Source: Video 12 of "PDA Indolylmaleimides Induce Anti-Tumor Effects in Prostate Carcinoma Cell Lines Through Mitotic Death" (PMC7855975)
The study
The authors compare two synthetic indolylmaleimide compounds, PDA-66 and PDA-377, on two human prostate carcinoma cell lines (PC-3 and LNCaP) and one canine line (CT1258) in culture.

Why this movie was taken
It is one of a set of live cell imaging movies of these lines given different doses of a compound, or only the solvent (DMSO). The file has no label of its own, and the published numbering does not clearly match the full movie list. The cells are probably LNCaP, but this is unsure. The treatment is also unsure: 1 µM PDA-66 by the list, or possibly 5 µM PDA-377 by the likely order of the published files. Single panel, greyscale transmitted light, no fluorescent marker. Cells were seeded in a 96-well plate the day before and kept at 37°C with 5% CO2. One image every 15 min for 72 h; the printed clock runs from 0 to 3 days. Scale bar 250 µm.

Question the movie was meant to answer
What happens to the number, shape, division and survival of the cells over 72 h under this condition?

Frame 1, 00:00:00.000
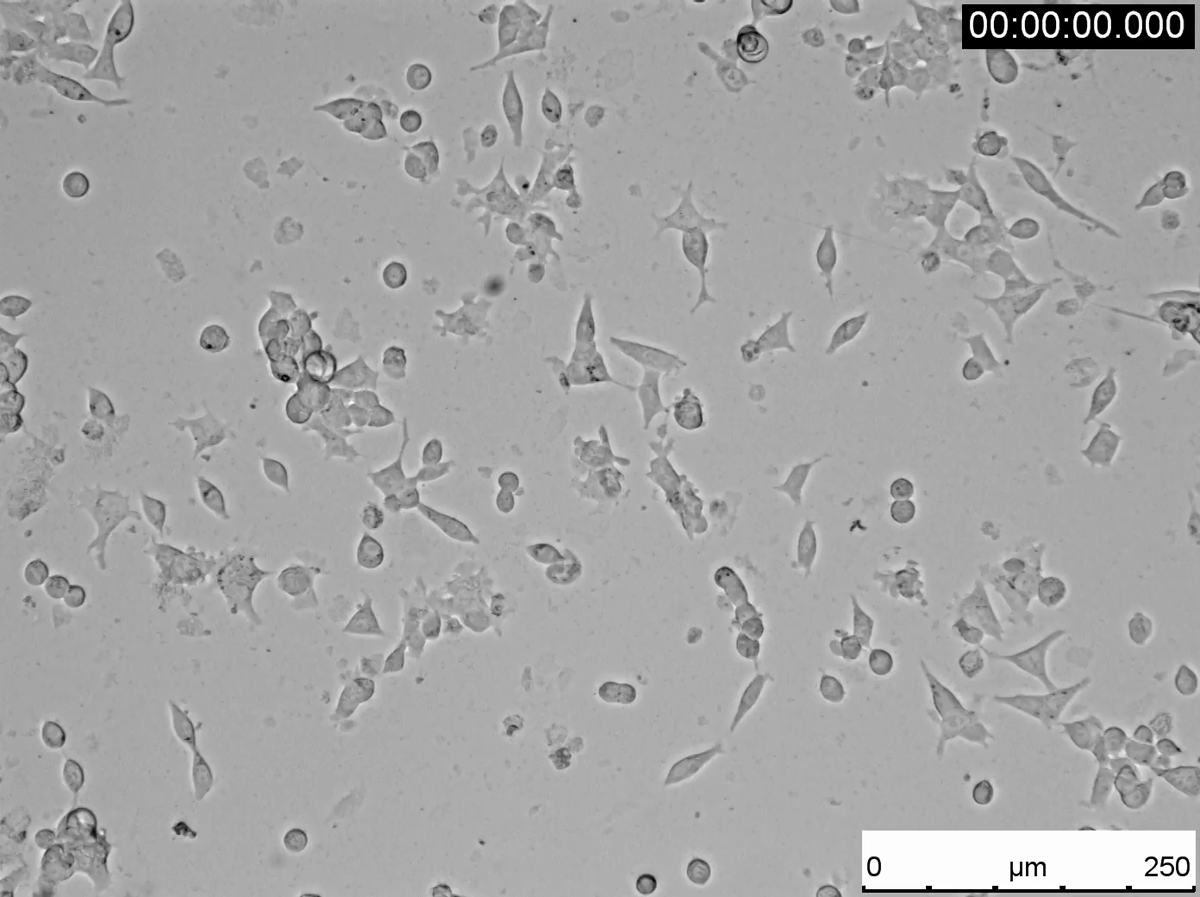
These are prostate carcinoma cells, probably LNCaP, about a day after seeding. Cells of this line normally grip the substrate through integrin adhesions, and actin and microtubules hold them in spindle or polygonal shapes. LNCaP is known for weak attachment to culture plastic (PMC4223027). To divide, a cell rounds up, builds a microtubule spindle, separates its chromosomes, pinches in two and spreads again. Indolylmaleimides descend from kinase inhibitors; PDA-66 has only a minor effect on GSK-3β, but in neural progenitors it was reported to inhibit microtubule polymerisation and arrest mitosis (PMC3922486). The movie therefore asks whether cells still enter and complete division, keep their shape and survive, though the compound and dose here are uncertain.

At the start the population is sparse and mixed. Many cells are attached, as their tapered bodies and thin processes show, while others sit in piled clusters held by cell–cell contacts. Scattered smooth, round cells may be in mitosis or simply poorly attached; one still frame cannot separate these. A pinched, two-lobed cell in the close-up and several touching round pairs suggest recent or ongoing division, but need following. Pale, ragged, flattened shapes may be damaged cells from seeding and handling, or living cells spread very thin, so they should not be counted as deaths yet.

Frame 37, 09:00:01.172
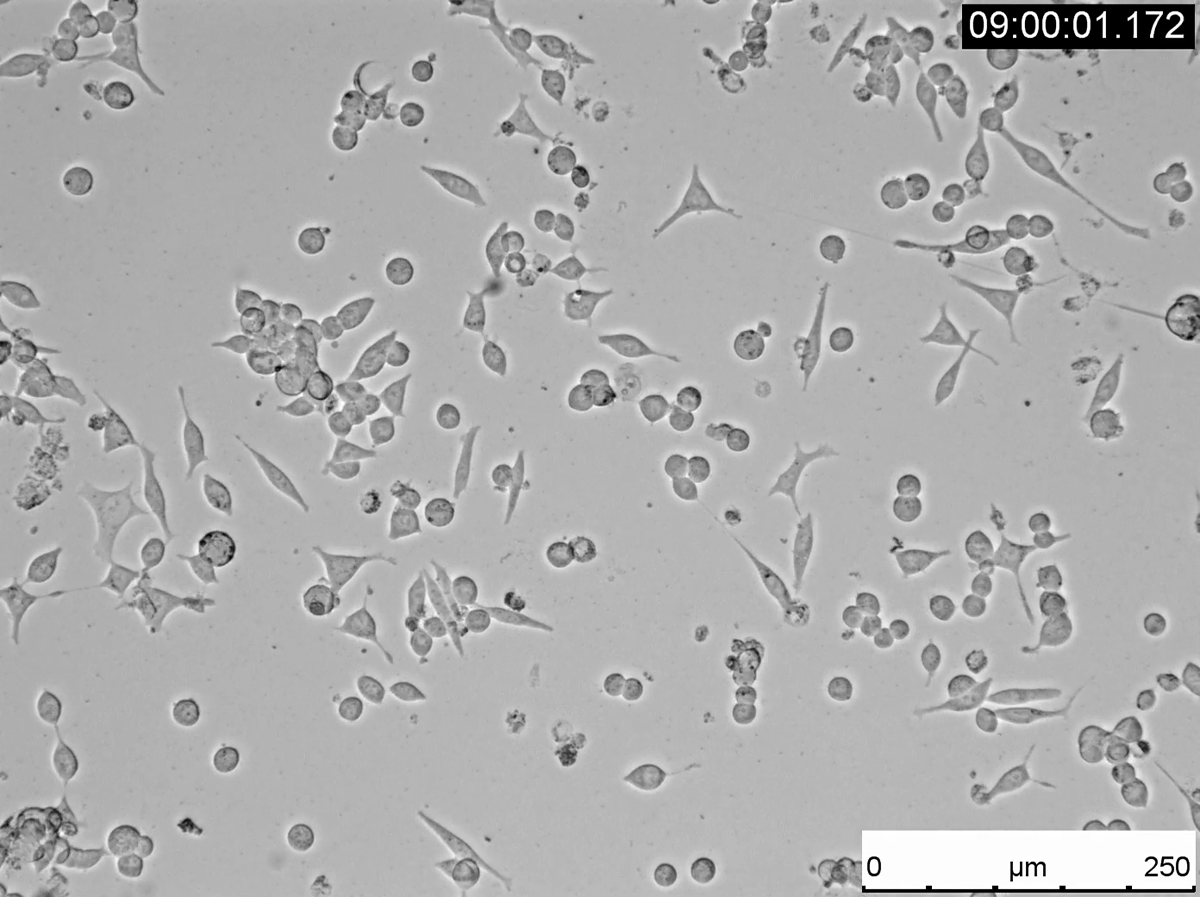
The cells have changed from thin, irregularly spread bodies into compact spindles and spheres, mostly within the first three hours. One flat, many-pointed sheet beside the main cluster collapses between 1.5 and 1.75 h into two tapered bodies, with no round stage between. That is too quick for mitosis, so the sheet was probably already two cells, perhaps sisters, spread together as one. They still appear joined by a thin strand at 9 h. Several of the ragged, pale shapes are therefore viable, thinly spread cells.

The contraction probably reflects weakened adhesion or increased cortical tension, from handling or the compound; without a matched control, neither can be assigned. Several isolated spheres have stayed round for all nine hours, too long for ordinary mitosis, but they were round at the start and may simply never have attached. More separate cells are visible, at least partly because clumps loosen. A granular cell has rounded and stayed swollen, probably injured, but widespread death is not evident.

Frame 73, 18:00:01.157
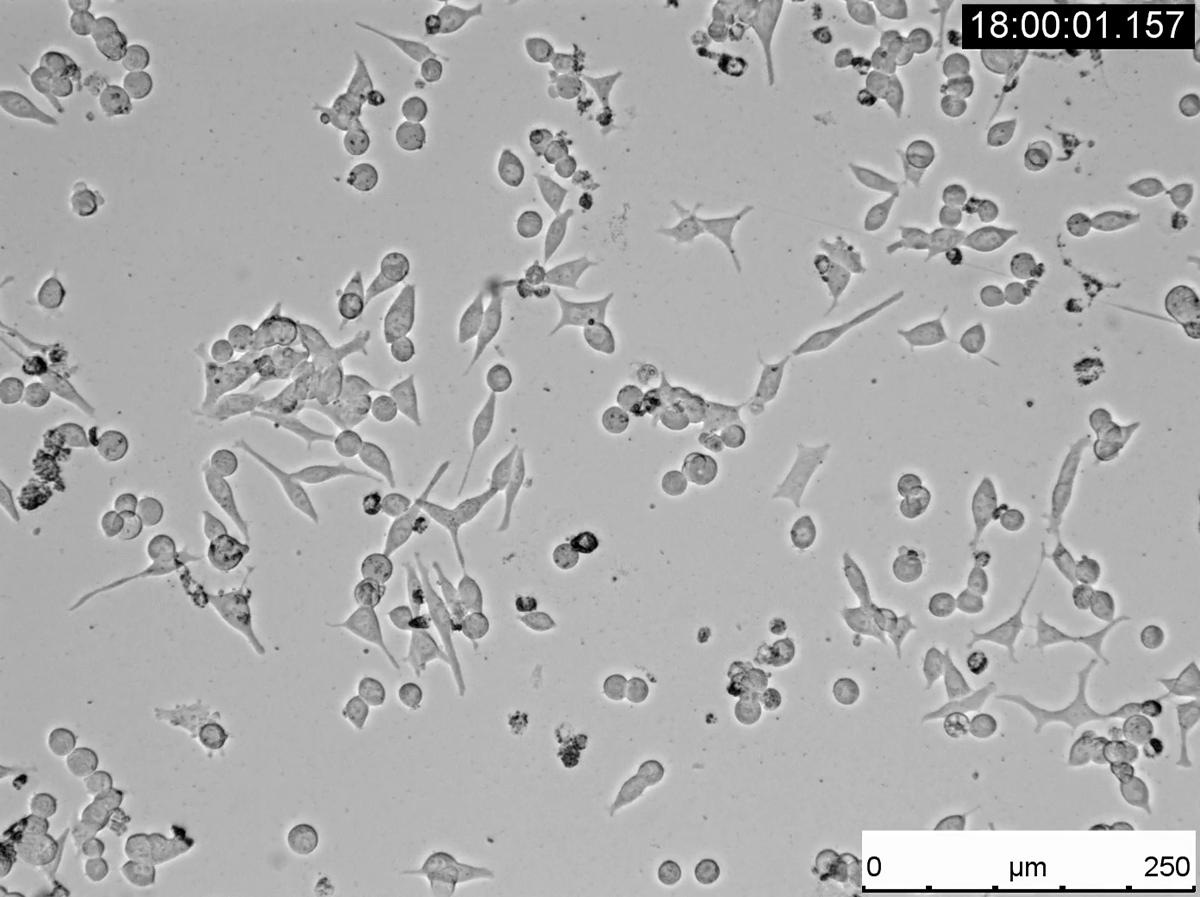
The population is now dividing, re-spreading and losing some cells at once. An isolated triangular cell right of centre pulls in its arms and is round by 9.5 h, cleaves at 11.75 h, and gives two attached, branched daughters by 18 h. Rounding to cleavage takes a little over two hours, so mitosis is not uniformly blocked.

A nearby sphere divides less cleanly. It pinches into two lobes by about 10 h, but by 13 h the lobes have merged into one tapered body, which flattens into a ragged sheet at 13.5 h and seems to show two nuclei. The sheet polarises into a spindle, and only at about 17.25 h are there two cells joined by a strand. The daughters probably stayed connected and were finally pulled apart by their own traction as adhesion recovered. The main cluster stays compact until about 13.5 h, then flattens outward, as cells probably exchange cell–cell contact for substrate grip. Some long-lived spheres also spread while others stay round.

Death is clearer now: more shrunken, dark bodies appear, including one partner of a round pair that darkens by 13.5 h and stays so. Apoptosis is likely but unproven, and its link to treatment is unknown.

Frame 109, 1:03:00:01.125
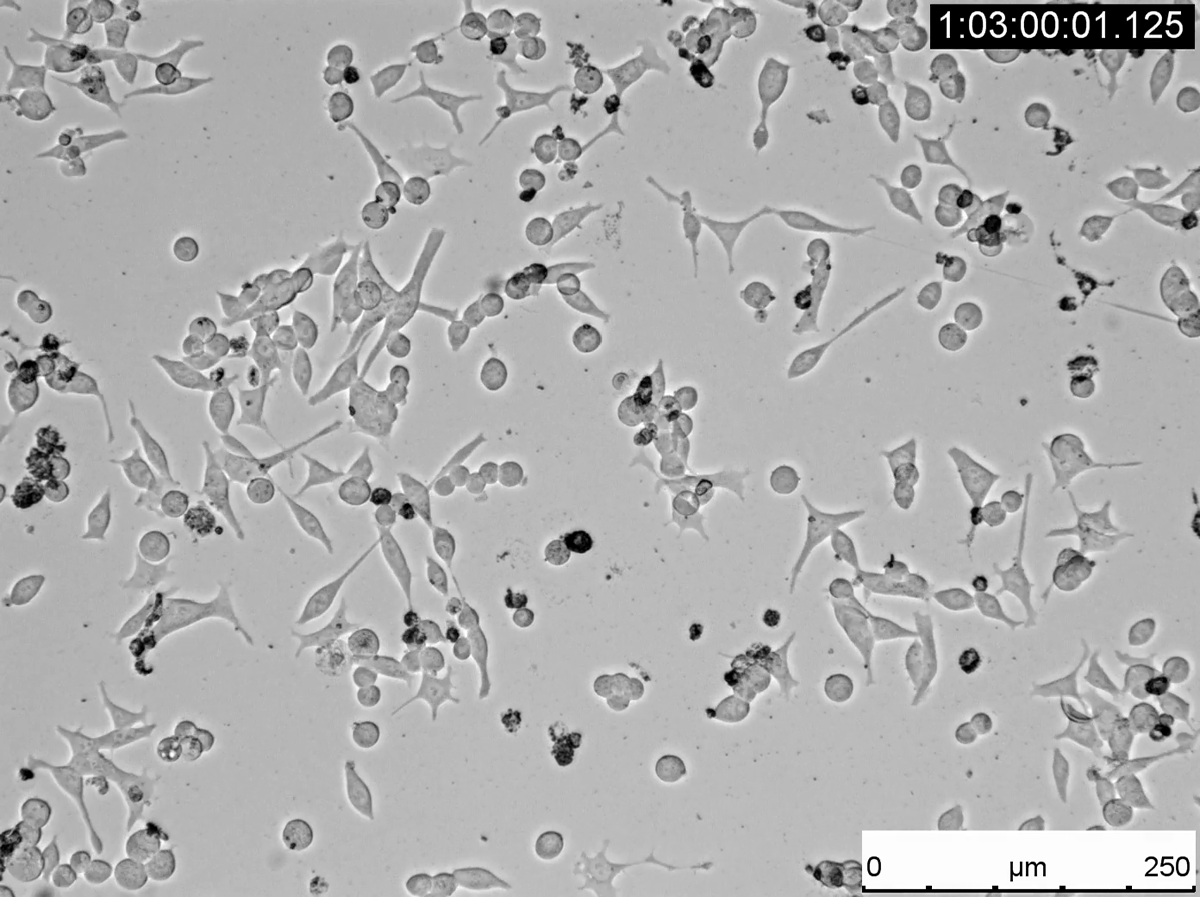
The cells have largely passed from regaining grip to dispersing and multiplying, while single cells keep dying. The main cluster loosens from about 21 h and by 27 h is a network of spindles and short chains, as probably expected when actin-driven protrusion and substrate adhesion outcompete cell–cell contact. To its left, a group of four spheres sends out processes by 22.5 h and becomes flattened spindles, so more of the long-rounded cells were viable.

Spreading is reversible: below centre, two spindles joined by a thin strand at 22.5 h let go of each other, one rounding by 23 h and the other by 25 h, and both are still round at 27 h. Nearby, a long-lived round pair becomes three lobes by 23.5 h and four by 26.5 h. Each member apparently divides without ever spreading, so cells need not be well attached to cycle. Right of centre, a long spindle collapses into a sphere within half an hour by 27 h, probably entering mitosis.

One granular cell condenses and darkens by 21 h, then swells and fragments by 27 h, suggesting apoptosis followed by secondary necrosis. Another is vacuolated at 21 h and soon a pale remnant, consistent with lysis. Growth appears to outpace loss.

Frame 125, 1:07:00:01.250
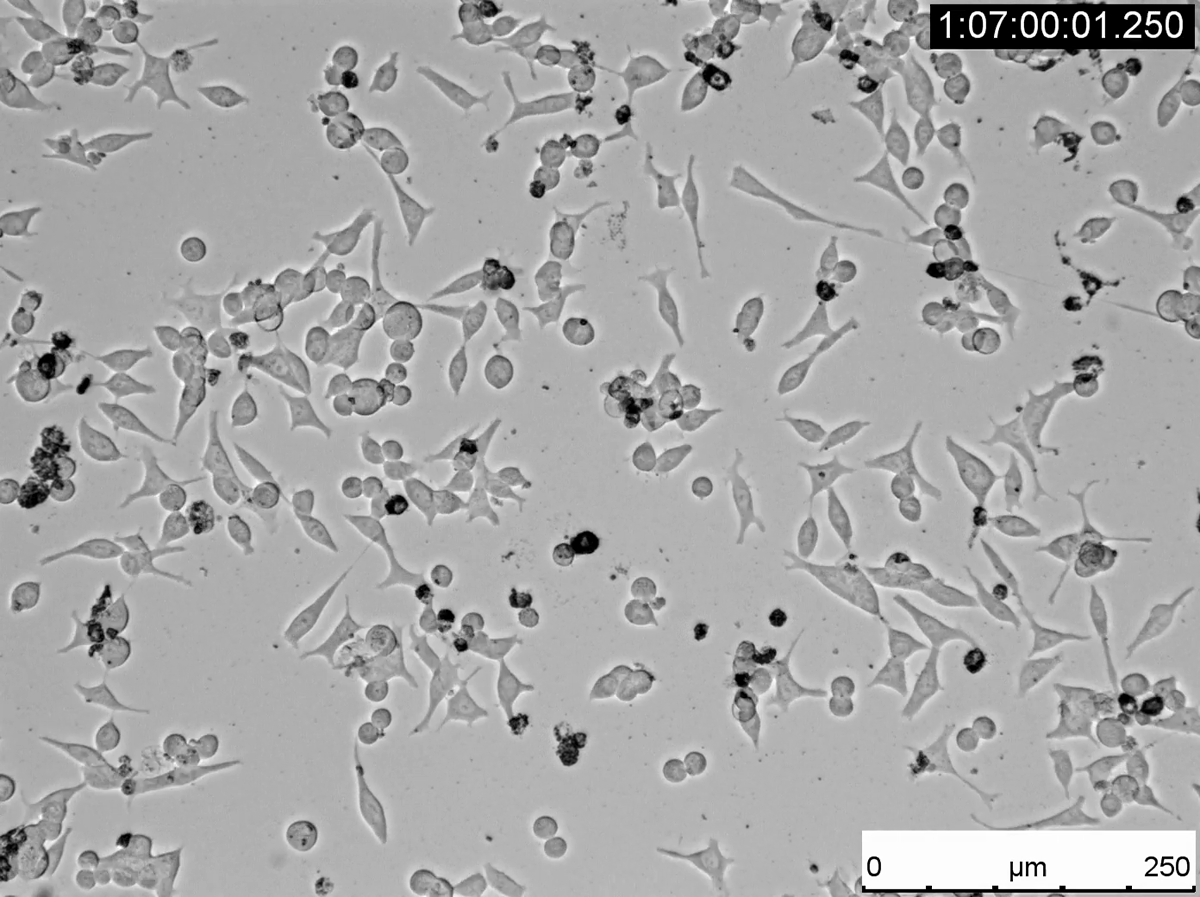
Mitosis is now the most visible activity. The sphere right of centre that formed at 27 h cleaves at 28.5 h, and its daughters have re-spread into spindles by 31 h. Near the lower left, a broad attached cell carrying dark dead material rounds by 29.75 h and is two-lobed by 31 h. In cells that start well spread, rounding to cleavage thus takes about 1.5 h or less, which argues against a general delay in building the spindle. The two spheres below centre cleave at about 30.25 and 31 h, five to eight hours after they rounded; poor grip before mitosis could explain that wait as well as slow mitosis.

One division appears to fail. Right of centre, a sphere touching debris pinches into two lobes by 27.5 h, but the furrow fades and by 30.5 h there is one smooth oval. Furrow regression would leave a binucleate cell, though one daughter sliding over the other is not excluded.

The main cluster is regaining round cells as its long spindle retracts, so dispersal is not one-way. In the lower-left group, a vacuolated cell becomes a pale ghost by 28.25 h, consistent with membrane rupture. Division still appears to outpace death.

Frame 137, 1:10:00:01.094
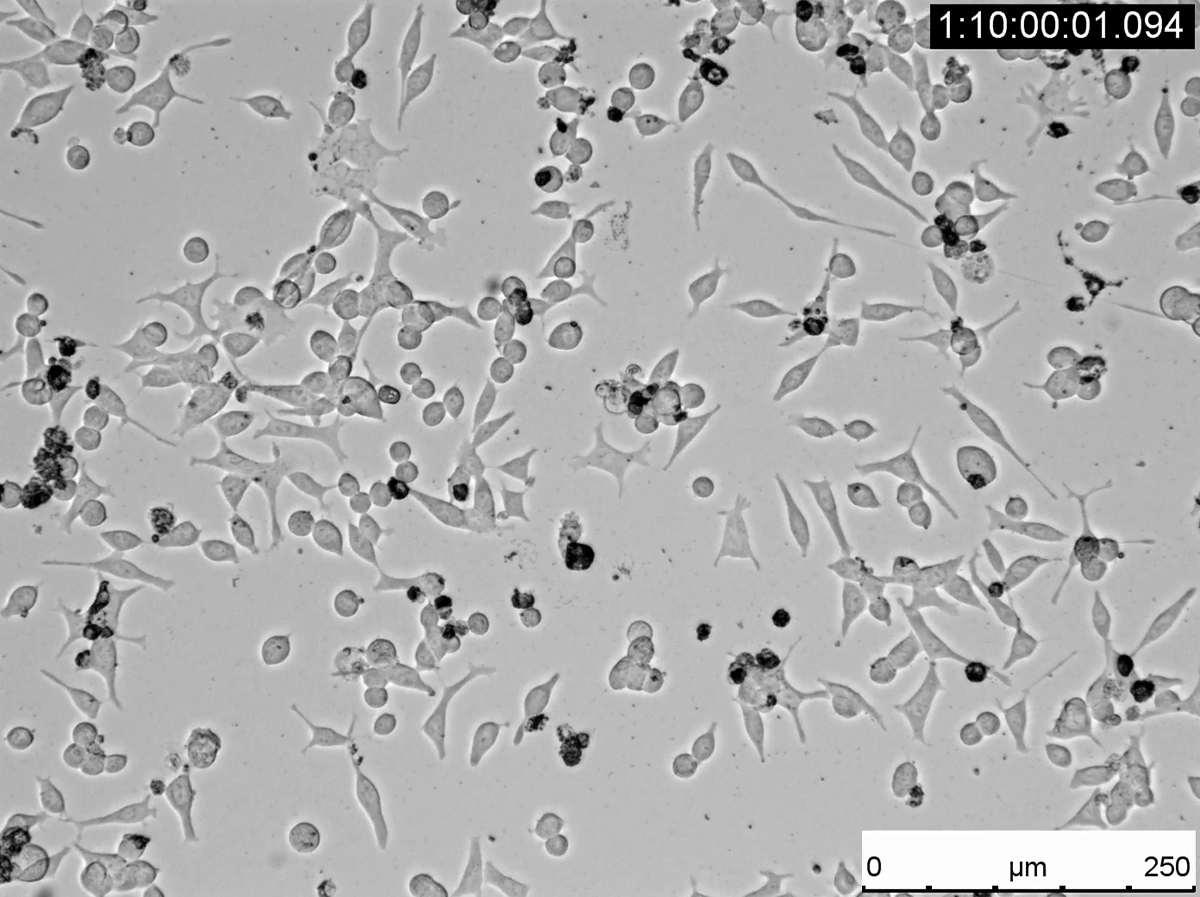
The cells are rapidly remodelling their grip on the substrate while division continues. Left of the central cluster, an oval cell that was already detached before 31 h becomes a smooth sphere by 32 h, swells to about 25 µm and cleaves between 32.5 and 33 h. Its mitosis itself therefore takes about an hour, and its earlier roundness was probably interphase with little grip. Of the pairs below centre, one now has a daughter starting to taper while the other is still round about three hours after dividing, perhaps because re-adhesion is slow. The cell whose furrow faded draws out a ragged edge at 31.5 h and is a single spindle by 32.5 h, which fits failed cytokinesis.

Right of the central cluster, a spindle retracts, stretches, thins into a pale ragged sheet at 32.5 h and regains a firm outline by 33 h, as expected from fast protrusion and retraction driven by actin and myosin. Paleness alone is therefore not proof of lysis. Nearby, a round pair moves onto a small clump, so aggregation persists alongside dispersal.

Death also continues: a sphere touching a dark corpse turns granular by 31.5 h and breaks down by 34 h, consistent with membrane failure. The cause remains unknown.

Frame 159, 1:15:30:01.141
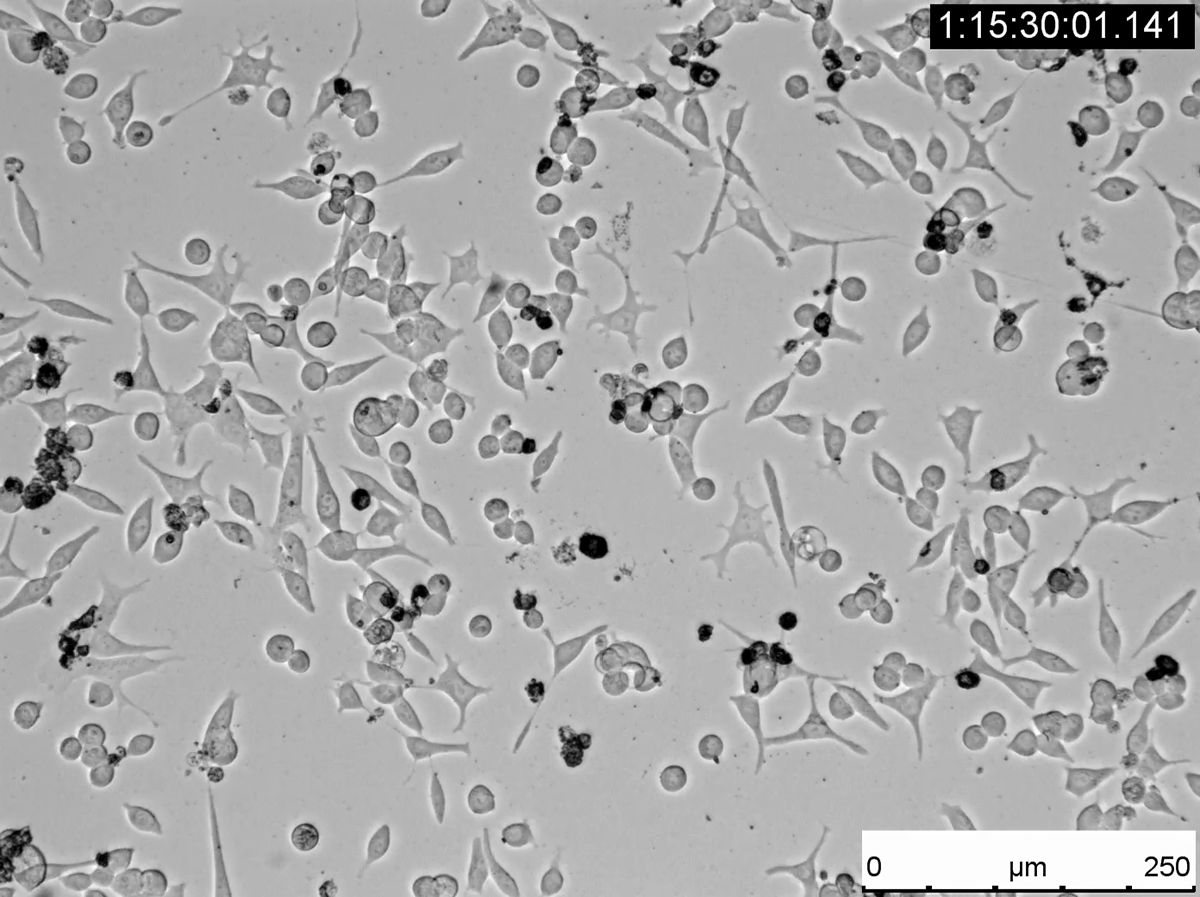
The cells mostly crawl, regroup and disperse, and touching is easily mistaken for dividing. Below the central cluster, an isolated, slightly tapered cell becomes round by about 35 h and keeps a steady diameter of about 21 µm. A smaller attached cell walks up from below between 37.75 and 38.25 h, rounds and docks on it at 38.5 h, so the resulting pair is an encounter and not a mitosis. The four-lobed clump that never spread takes in another sphere, compacts into one smooth-edged ball by 37 h and then shows separate lobes again. Cell–cell adhesion probably pulls it together where substrate grip is weak.

Within the cluster, a pale, thin cell elongates into a tall wedge with a fringed front by 39.5 h, probably through actin-driven polarisation. Right of centre, cells draw out long, thin processes, so the cytoskeleton still supports strong elongation.

One large cluster cell rounds into a sphere about 34 µm across by 37 h, later with a rounded inclusion. Failed cytokinesis, swelling or cell engulfment are all possible. Nearby, a dark granular cell breaks down into pale debris by 38.5 h, while a cell right of centre becomes vacuolated, probably dying. Loss remains scattered rather than synchronous.

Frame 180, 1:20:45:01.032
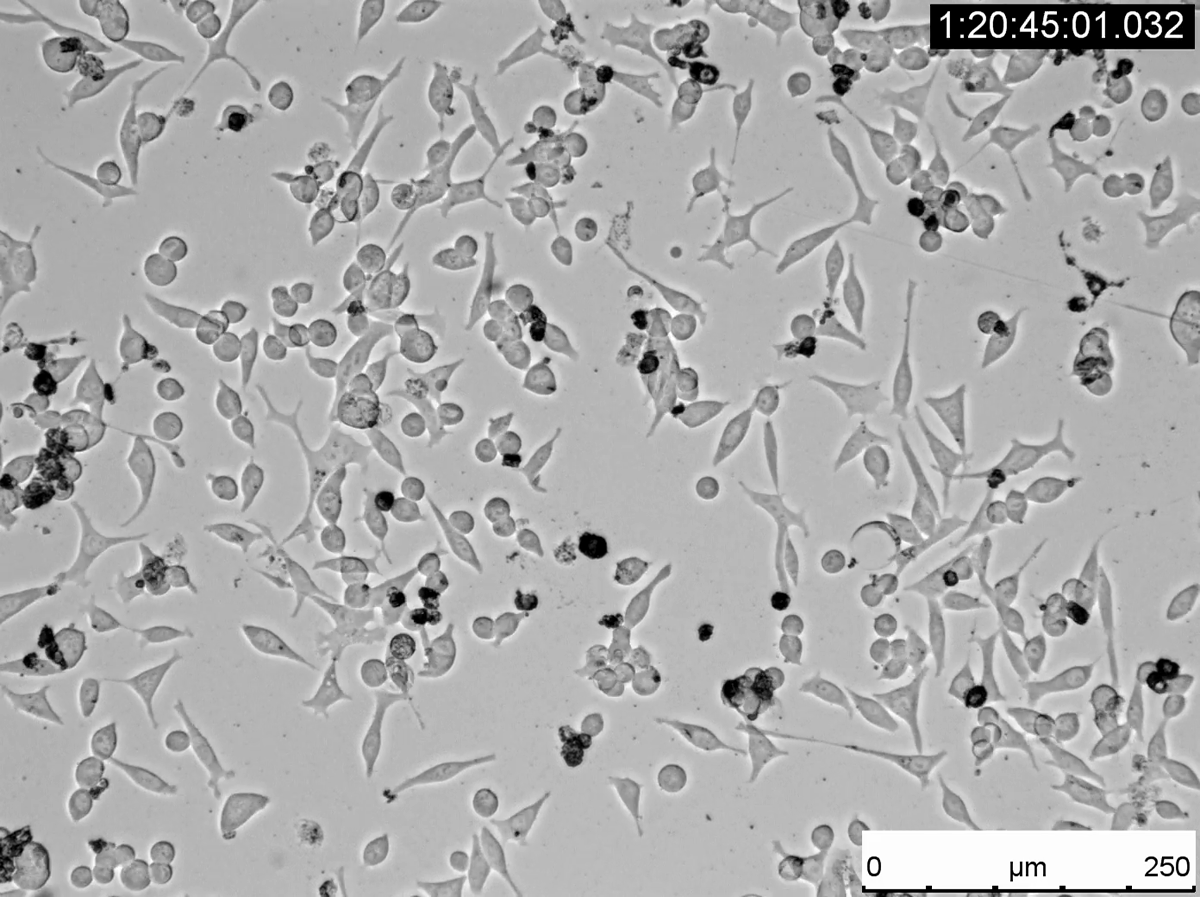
The cells become more crowded, and individuals switch between flat and round at very different speeds. Right of centre, a pale star-shaped cell stays broad until about 43 h, then collapses into a narrow bipolar cell by 44.75 h. Actin and myosin probably concentrate protrusion at two ends and pull in the other arms. Nearby, a flat cell loses its arms after 41.5 h and is nearly round by 43 h, still undivided and bearing dark specks, so mitotic entry and injury both remain possible.

Below centre, an isolated sphere stays about 17.5 µm wide and undivided throughout. A tapered neighbour crawls out from beside dark debris from 43 h, reaches it at 44 h and settles against it by 44.75 h. Long rounding here is therefore not mitosis, and fits a living cell with little grip.

Beside the star, the vacuolated cell swells after 39.5 h into a clear balloon nearly 40 µm across by 43 h, with almost empty contents. That is consistent with failed volume control and necrotic lysis. The large inclusion-bearing sphere becomes more granular, which weakly favours injury over recovery. A textured sphere at lower left crumbles by 40.5 h. Another clump with dark corpses contracts and stays compact; this may be adhesion or engulfment.

